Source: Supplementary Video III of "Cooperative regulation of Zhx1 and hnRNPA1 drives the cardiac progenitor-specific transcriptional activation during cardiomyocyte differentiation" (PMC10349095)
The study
The authors ask what the zinc finger and homeobox protein Zhx1 does while mouse and human embryonic stem cells differentiate into cardiomyocytes. They remove, reduce or overexpress it and compare the cultures with controls.

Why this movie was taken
It belongs to the human part of the study, in which H9 embryonic stem cells carrying shRNAs against ZHX1 (delivered by lentivirus) are compared with control cells. Videos III and IV are cited together for this comparison. The caption does not say which condition each one shows; III is probably the control, by order only, so this is unsure. Cells were grown on Matrigel and treated with CHIR99021 (8 µM, 48 h), then IWP2 (5 µM, 48 h from day 3), then kept in RPMI/B27 from day 7. The movie is a single panel of unlabelled cells in transmitted light (it looks like phase contrast), with no fluorescent marker. Day of filming, frame interval, playback speed and scale are not given; no clock or scale bar is visible in the frames seen.

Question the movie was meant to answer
Does the differentiated culture show any contractile activity, and if so, where, how strongly and with what rhythm?

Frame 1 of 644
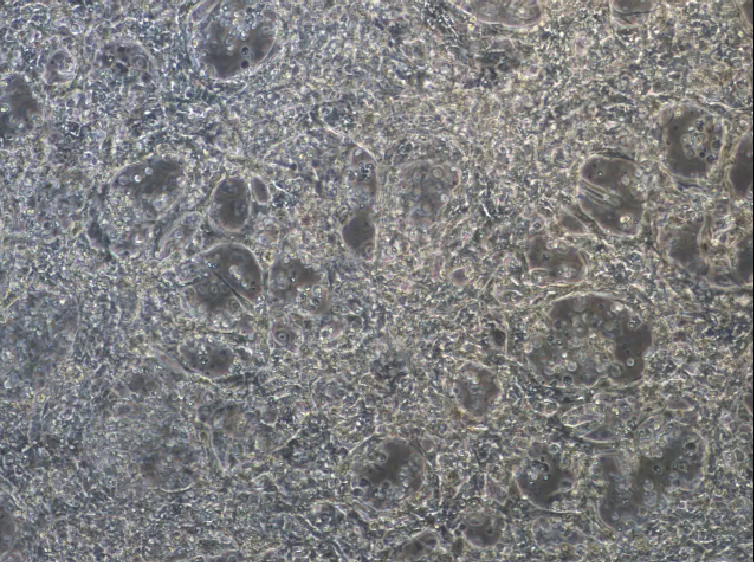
H9 cells have here been pushed toward heart muscle by timed Wnt control: CHIR99021 inhibits GSK3 so β-catenin drives a mesoderm programme, then IWP2 blocks Wnt secretion, which in this protocol steers mesoderm toward cardiac progenitors. Cardiomyocytes made this way usually beat without a nerve supply. Spontaneous depolarisation, from membrane currents and calcium cycling in the sarcoplasmic reticulum, opens calcium channels, the calcium transient lets myosin pull on actin, and gap junctions spread the impulse so that coupled cells shorten together. The movie asks whether this culture has reached that stage, and so whether ZHX1 level matters to it, though which condition this is remains uncertain.

The cells have formed a dense, probably multilayered sheet in which single outlines are hard to follow. Rounded gaps interrupt it, edged by smooth, bright rims, and a few thin cords cross them, as expected if the tissue pulls on itself and has retracted or thinned there. Round, refractile bodies in the gaps are probably dead or detached cells, common after CHIR treatment. The unlabelled sheet may also hold fibroblast-like or other non-muscle cells. One still frame cannot reveal beating; movement of rims and cords, which any contraction should tug, will be the test.

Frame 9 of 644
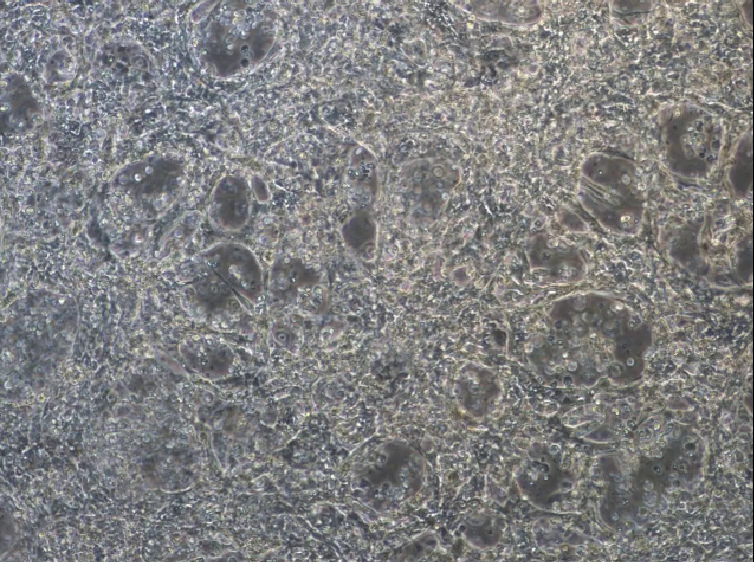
The sheet is already in motion, and the movement looks like tissue lengthening again after a contraction. Over these eight frames the dense area, the lower central gap and the central dark cluster shift together one way, while the elongated central gap and the tissue toward the right-hand gap shift the other way. The centre of the sheet between them becomes about 1.5% longer. Stage drift would carry everything in one direction, so these opposite shifts belong to the tissue. At the same time, cells near the edge beyond the oval gap draw slightly closer together.

This is what relaxing cardiomyocytes would do: calcium is pumped back into the sarcoplasmic reticulum, cross-bridges release, and the elastic, attached sheet springs back. The displacement is far smaller than a gap's width, so rims and cords keep their shapes and simply travel with their neighbours. Eight frames show only part of one movement. They cannot yet prove that it repeats, and slow non-muscle tension remains possible until it does.

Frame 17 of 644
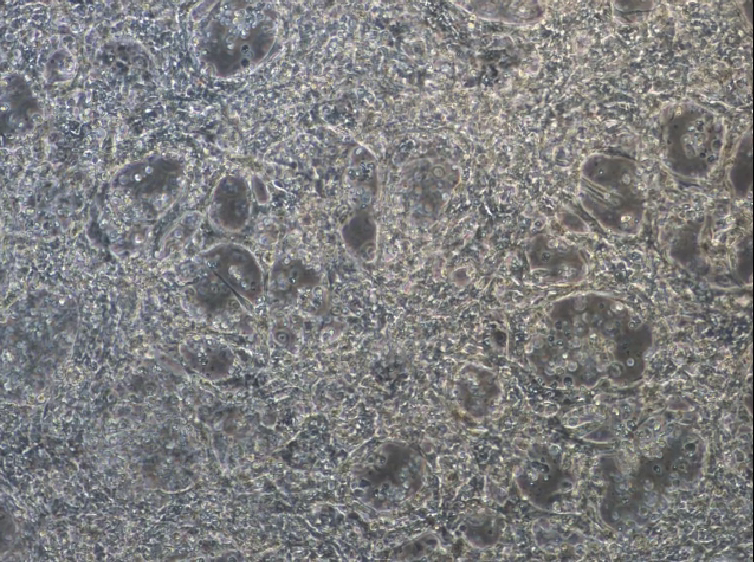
The centre of the sheet reaches its longest state while a new contraction starts at the edge beyond the lower central gap. Between frames 9 and 17 the small gap, the dense area, the lower central gap and the dark cluster all move toward that edge. Cells there come closer together by about half a percent, while the tissue around the straight-cord and elongated central gaps is stretched. Neighbouring rims are therefore pulled along together, with little change of shape.

Contraction at one side and stretch at another is expected when myocytes do not all fire at once: the active cells shorten and tow relaxed neighbours through cell junctions. The softening of fine borders in the dense area comes at least partly from this shared motion, though compression adds its own flicker. A wave of activation entering from beyond that edge would explain the order. Local tugging by a few cells would not easily move so much of the sheet, but the next frames must show whether the shortening travels.

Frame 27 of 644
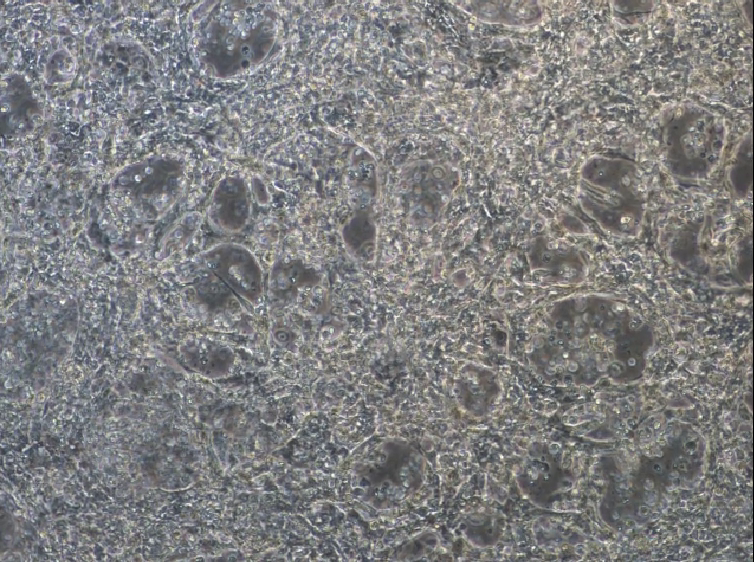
The contraction now travels into the middle of the sheet, and cells on either side are drawn toward each other. Between frames 17 and 27 the dense area, the small gap, the lower central gap and the dark cluster reverse and move inward, while the elongated central gap, the right-hand gap and the tissue beside it move to meet them. The span between that tissue and the dark cluster shortens by about 2%, and the small gap narrows by a similar fraction between the rims facing the dense area and the straight-cord gap. Shortening peaked at the edge beyond the lower central gap near frame 21 and lies near the small gap by frame 27.

Such a converging, moving band fits cardiomyocytes excited in sequence: depolarisation passes through gap junctions, calcium rises cell by cell, and each row shortens in turn. Unlabelled imaging shows only the mechanical result, so the electrical and calcium steps are inferred. Compression cannot easily make distant regions converge.

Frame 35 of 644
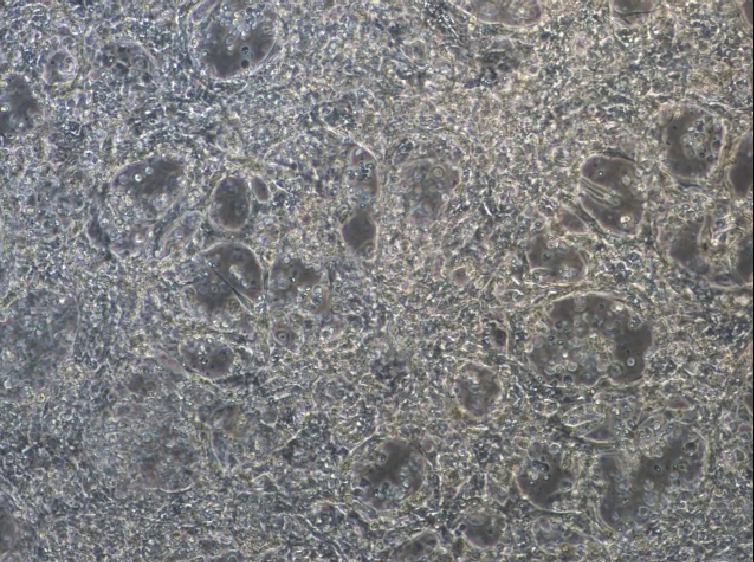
The band of shortening moves on across the sheet, so contraction passes as a wave and not as a single twitch. By frame 35 it has left the small gap and lies between the straight-cord and oval gaps, level with the elongated central gap. Between frames 27 and 35 these structures are drawn toward it, while tissue near the far edge, beyond the oval gap, moves the opposite way to meet them. Behind the band, the dense area begins to lengthen again.

The left-hand cord and rims shift with the sheet by only a small fraction of a gap's width, which is why their shapes look steady. The relaxation behind the front probably reflects calcium reuptake and elastic recoil. The centre has now gone from lengthening through full stretch to contraction and on to renewed lengthening, so one cycle takes roughly 35 frames. Cardiomyocytes coupled over the whole field are the likeliest cause; whether the cycle repeats will test this.

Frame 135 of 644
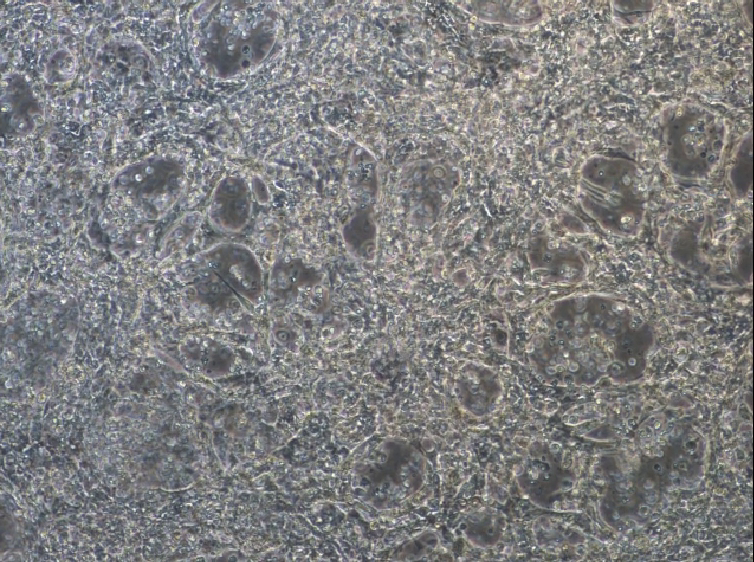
The sheet beats regularly: three contraction waves cross its centre between frames 35 and 135, with peak shortening there near frames 67, 101 and 135. Each begins at the edge beyond the lower central gap and reaches the opposite edge about 22 frames later. The interval of about 34 frames and the repeated direction fit coupled cardiomyocytes driven by one dominant source, which lies outside the field or near that edge. The recording cannot show whether that source is a pacemaker or a circulating impulse.

Frame 135 catches the centre at full shortening, so the slightly narrower gap beside the dense area is a real part of the beat. The gap reopens between waves. Frames 101 and 135 are one cycle apart and look almost alike because they catch the same phase. The tissue does not stay contracted: every wave is followed by recoil, and a small uniform shift of the whole field over these frames is drift of the stage or dish.

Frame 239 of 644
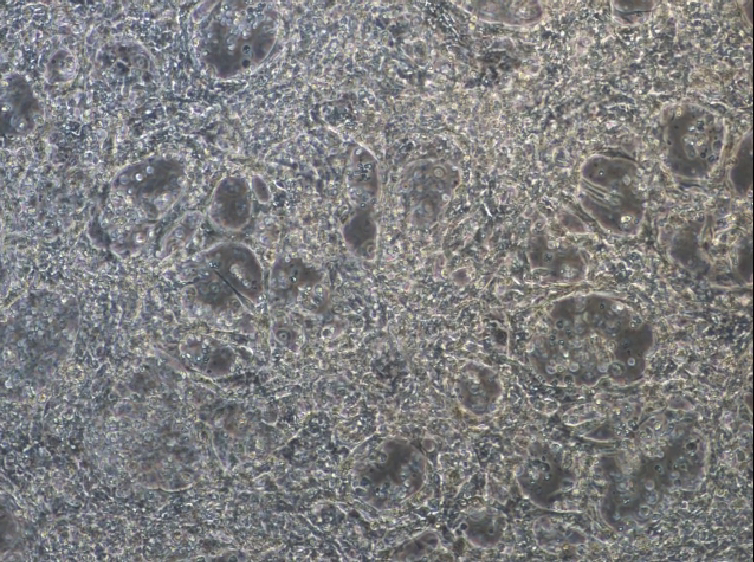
The beat continues with steady strength and rhythm: waves reach full shortening at the centre near frames 169, 201 and 237, so frame 239 again shows the central tissue contracted. The dark cluster, the dense area and the tissue near the right-hand gap repeat almost the same excursion in every cycle. The parallel cords there are carried along with their surroundings. Steady amplitude suggests that calcium release and refilling keep pace with the rhythm, though calcium itself is not imaged.

A second, slower movement appears in the small gap. Mottled, rounded material moves into its end farther from the central dark cluster, so the clear area in that half falls by about a third between frames 135 and 239. The other half stays clear. The material creeps in a consistent direction, unlike the beating rims. It is probably loose or dead cells shifted by the beats or by fluid; it has no label, so active crawling is not excluded.

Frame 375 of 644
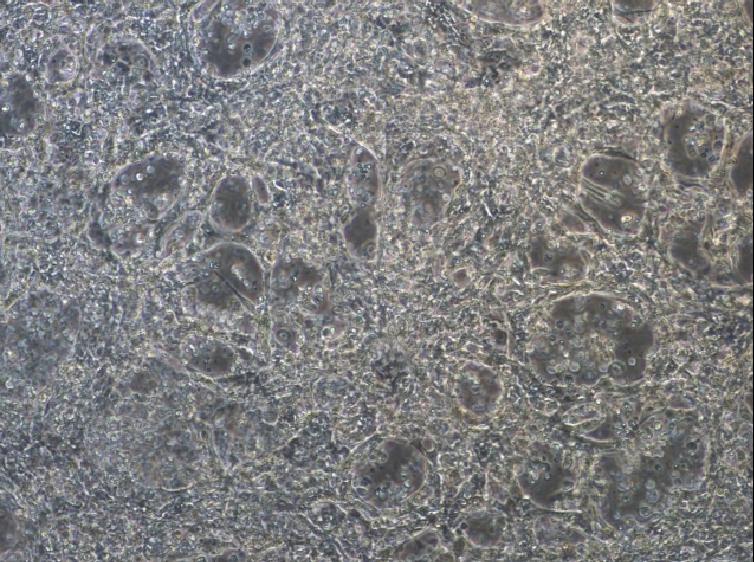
The sheet keeps beating without tiring. Shortening peaks at the centre near frames 269, 305 and 337, and a fourth wave is passing through the middle at frame 375. Before this wave, the dark cluster, the dense area and the lower central gap lay farther from the elongated central gap; between frames 361 and 375 they converge with it, as in earlier beats. The last interval is a little longer, nearer 40 than 35 frames, a modest variation that spontaneous rhythms commonly show.

Adhesion to Matrigel and elastic neighbours return the tissue to nearly the same shape after each beat, so the main gaps neither close nor widen. The small gap is the local exception: the mottled material drifts on through its half farther from the central dark cluster, toward the rim shared with the straight-cord gap, and the clear area behind it begins to recover. The surrounding rims do not make this lasting shift, so it belongs to loose material and not to contraction or drift of the field.

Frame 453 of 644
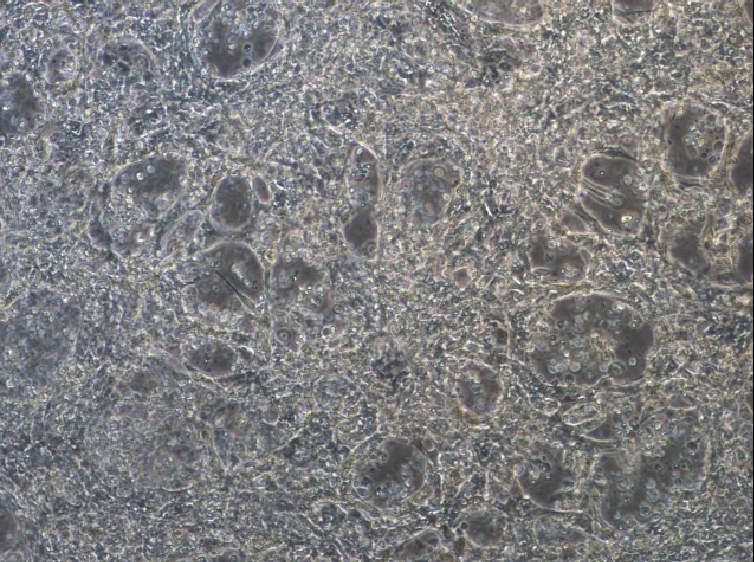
The sheet goes on beating, with waves at the centre near frames 377, 415 and 451, so the interval here is about 36 to 38 frames. Frame 453, like frame 375, falls near peak shortening of the central tissue, and the two stills therefore look alike although the dark cluster and dense area have moved away and returned between them. The straight cord rides with its anchoring cells, so it shifts without visibly bowing.

No gap in the sheet closes and I see no division, which fits a recording of seconds and not hours. The exception to this constancy is the loose material in the small gap, which continues to clear from the half farther from the central dark cluster and gather at the opposite rim. Its progress over so few beats is probably too quick for crawling cells if playback is near real time, and favours passive transport. The repeated, travelling shortening makes absent or silent myocytes untenable.

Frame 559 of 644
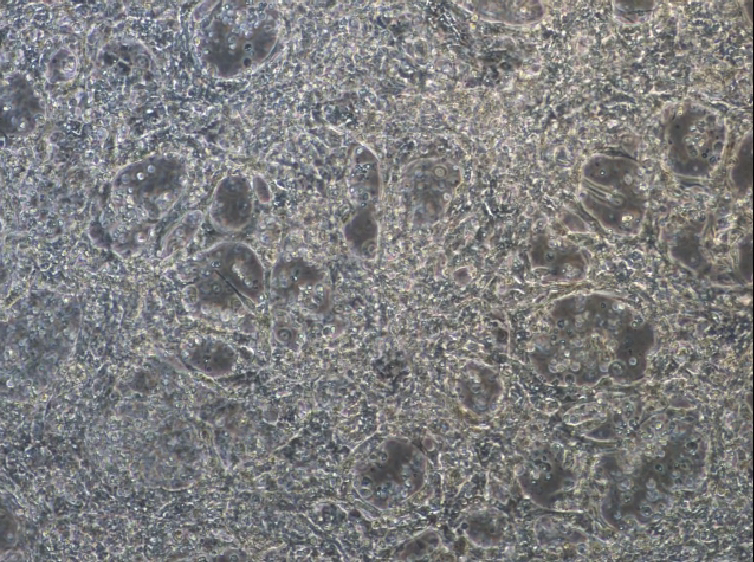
The beat holds its course: waves reach the centre near frames 485, 523 and 557, 34 to 38 frames apart, and frame 559 again catches the central tissue shortened. Frames 525 and 559 are about one cycle apart, so they match closely, but between them the dark cluster, the dense area and the right-hand gap complete a full excursion and return. The parallel cords and the refractile bodies move with the tissue that holds them.

The spatial order is unchanged, from the edge beyond the lower central gap toward the opposite edge. This favours a fixed source or a fixed circuit feeding the sheet. Tissue near the large gap and along the neighbouring edge moves less than the centre, perhaps because fewer active cells lie there or because attachment holds them. In the small gap, the half farther from the central dark cluster is now largely clear, the loose material having collected along the rim nearer the straight-cord gap.

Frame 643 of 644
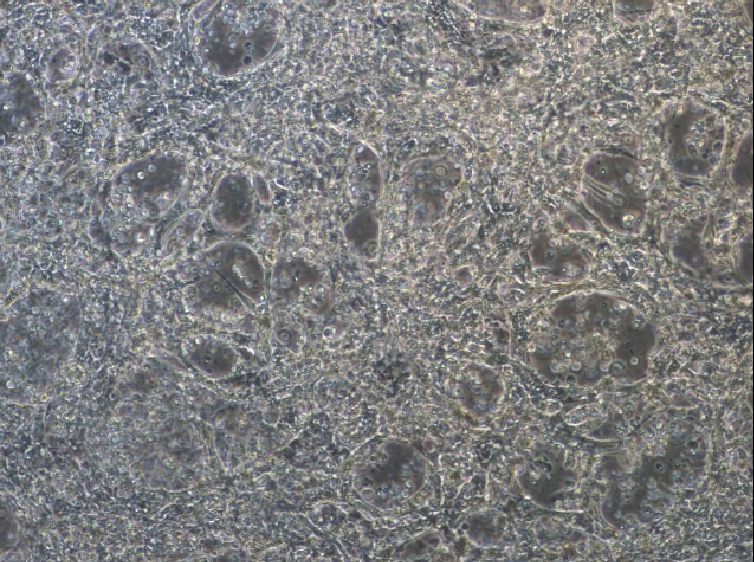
The sheet is still beating when the movie ends. Waves pass the centre near frames 593 and 623, and at frame 643 another is entering at the edge beyond the lower central gap. This last frame therefore shows the centre stretched, unlike frames 453 and 559: the lower central gap and the dark cluster have moved toward the contracting edge, while the elongated central gap and the tissue near the right-hand gap have moved away from it. The central span is about 1.5% longer than at frame 559.

The size of the excursion is almost the same as in the first beats, so the tissue shows no fatigue, arrest or loss of coupling. The small gap also keeps the clearer form it had at frame 559. The movements are small, but they span the field and keep a stable order, which points to a functional syncytium of cardiomyocytes. They do not reveal where the impulse arises or which ZHX1 condition this is.

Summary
This culture is a dense sheet of differentiating H9 cells that beats throughout the movie. Bands of shortening, 18 of them at the centre of the sheet, travel from the edge beyond the lower central gap to the opposite edge. Ahead of each band tissue is drawn toward it; behind it the cells lengthen again. This is the mechanical pattern expected of cardiomyocytes joined by gap junctions, in which depolarisation, calcium release and myosin force pass from row to row, although only movement is imaged.

The excursions are small, about 0.2% of the field's width for most cells, and local length changes by about 1 to 2%. Rims, cords and refractile bodies move with the tissue, so the main gaps keep their form. Many of the chosen stills fall near one cycle apart and catch the same phase, which hides the beat.

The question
Contractile activity is clearly present and spreads over nearly the whole field. It is strongest in the central tissue and weakest near the large gap and the edge beside it. Beats come every 35 frames (range about 30 to 40 at the centre) with nearly constant strength from start to end. If playback is real time at 25 to 30 frames per second, that is about 43 to 51 per minute. Each picture is held for about four frames, so one beat is sampled by only about nine pictures and the fine time course is lost. Opposite regions converge and separate and the beat interval varies, so neither drift nor periodic compression explains the motion. The movie does not locate the pacemaker or identify the ZHX1 condition. Video IV, measured the same way, shows brief twitches every 59 frames or so with long rests and little movement in most of the field. This fits a difference in condition, but cell density and appearance differ too.

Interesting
First, a wave needs about 22 frames, nearly two thirds of a cycle, to cross the field. In another human embryonic stem cell monolayer, conduction was about 35 mm/s at day 18 and rose to 120 mm/s at day 28 (PMC5339708). A field in which single cells can be made out is probably only a millimetre or two across, so conduction here looks much slower, perhaps through immature or poorly coupled cells. In cell sheets contraction need not follow the electrical order (PMC7511828), so voltage or calcium mapping with a scale bar is needed.

Second, the sheet is never wholly at rest, unlike the culture in Video IV. A regular pacemaker beyond the edge would explain this, but so would a circulating impulse; re-entry is known in cultured cardiomyocyte layers when connections are broken (PMC7210299). Timing becomes irregular near the weakly moving edge beside the large gap, but not consistently enough to establish a rotor. A wider field or gap-junction block would help separate the two.

Third, loose material creeps through one half of the small gap, first clouding it and then leaving it clearer than at the start. Neighbouring tissue returns after every beat, so this is not drift of the field. I think beats or fluid carry loose cells, but this is a guess; tracking stained dead cells with beating stopped would test it.

